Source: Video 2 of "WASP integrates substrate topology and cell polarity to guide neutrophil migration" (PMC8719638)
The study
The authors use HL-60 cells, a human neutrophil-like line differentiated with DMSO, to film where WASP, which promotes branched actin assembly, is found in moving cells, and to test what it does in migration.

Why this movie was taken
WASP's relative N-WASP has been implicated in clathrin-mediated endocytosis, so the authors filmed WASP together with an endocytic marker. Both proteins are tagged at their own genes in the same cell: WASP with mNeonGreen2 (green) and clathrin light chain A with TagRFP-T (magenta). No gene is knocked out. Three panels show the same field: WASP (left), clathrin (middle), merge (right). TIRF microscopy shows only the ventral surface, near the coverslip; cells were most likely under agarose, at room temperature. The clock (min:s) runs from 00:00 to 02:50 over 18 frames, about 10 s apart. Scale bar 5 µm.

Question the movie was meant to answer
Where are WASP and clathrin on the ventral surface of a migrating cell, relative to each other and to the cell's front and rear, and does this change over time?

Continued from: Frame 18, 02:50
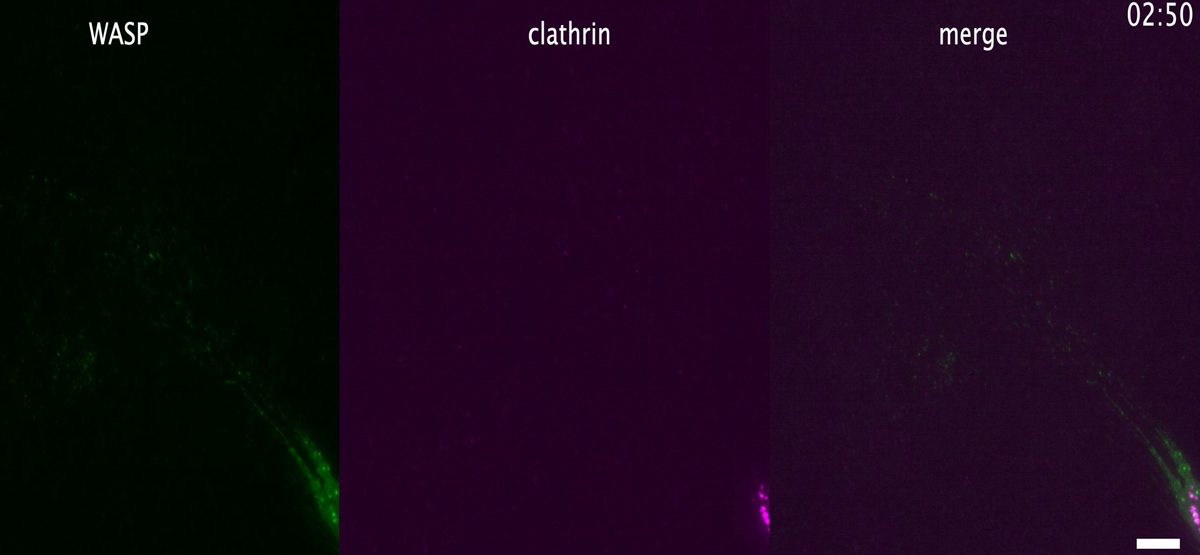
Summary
This neutrophil-like cell crawls by protruding at the front while its rear is drawn in, probably through Arp2/3-branched actin ahead and myosin II contraction behind, neither of which was imaged. The neck usually advances 3 to 4 µm per 10 s. At 00:00 the cell is already polarized, with WASP puncta beneath its front half and clathrin concentrated where the body narrows into the tail. A lobe forms at 00:20 and the body swings toward its side by 00:40; a neighbouring sector leads from 00:50 on much the same heading. The WASP field reorganizes with each change of front, as puncta assemble behind the advancing edge, stay where they formed on the substrate, and disappear farther back. The cell elongates by 01:10, and by 01:30 its rear catches up while WASP puncta thin out. The front leaves the field from about 01:50. Thereafter the tail follows, its clathrin still clustered, leaving WASP-positive strands and spots by 02:50.

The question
WASP puncta mainly occupy the ventral surface beneath the front half, mostly behind a margin poor in bright puncta, while clathrin concentrates at the neck and along the rear flanks. The WASP field shifts as the cell turns and clathrin stays rearward (00:00, 00:30, 00:50). The two also move differently: front WASP puncta hold their substrate positions as the cell passes over them, whereas the clathrin cluster travels with the neck. The rear of the body lacks bright WASP puncta by 01:50. Beneath the body, WASP and clathrin puncta coincide no more than expected by chance. The division is incomplete at the rear: WASP overlaps clathrin at the neck, clearly at 00:30 and 00:50, and also extends behind clathrin in the tail.

The movie answers clearly for this cell until the front leaves around 01:50, and only partly afterwards. It argues against coated pits as the main site of front WASP, but co-localization alone cannot establish or exclude an endocytic function at the rear. N-WASP does join some coated pits late in other cells (PMC9217951), so brief recruitment could be missed at 10 s intervals.

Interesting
1. Front WASP puncta hold their substrate position as the body passes over them, in every interval while the front is in view; roughly half last 10 s. In a companion movie of the study they also stay put, but drift rearward when EDTA prevents integrin engagement. WASP might assemble at membrane deformations, or at podosome-like adhesions such as those known in other myeloid cells (PMC3037472). That they stay fixed is clear; what they are is not. Imaging every second, on flat surfaces and on beads or ridges that bend the membrane, with an integrin marker, would test this.

2. WASP puncta fall by about a third between 01:10 and 01:30, as the tip briefly slows and the body shortens, while diffuse WASP persists. Assembly may respond to changing polarity signals or membrane tension. The loss is fairly clear, though the overall signal also dims somewhat, and its cause is a guess. Active-Cdc42 and tension reporters, filmed with WASP in many cells, could separate these.

3. WASP-positive strands and spots remain on the substrate without detectable clathrin (01:50, 02:50). They could be retraction fibres or shed membrane, perhaps with little active WASP. Their persistence is clear, their nature is not. Membrane, actin and Arp2/3 markers would help, with untagged cells controlling for autofluorescent debris.

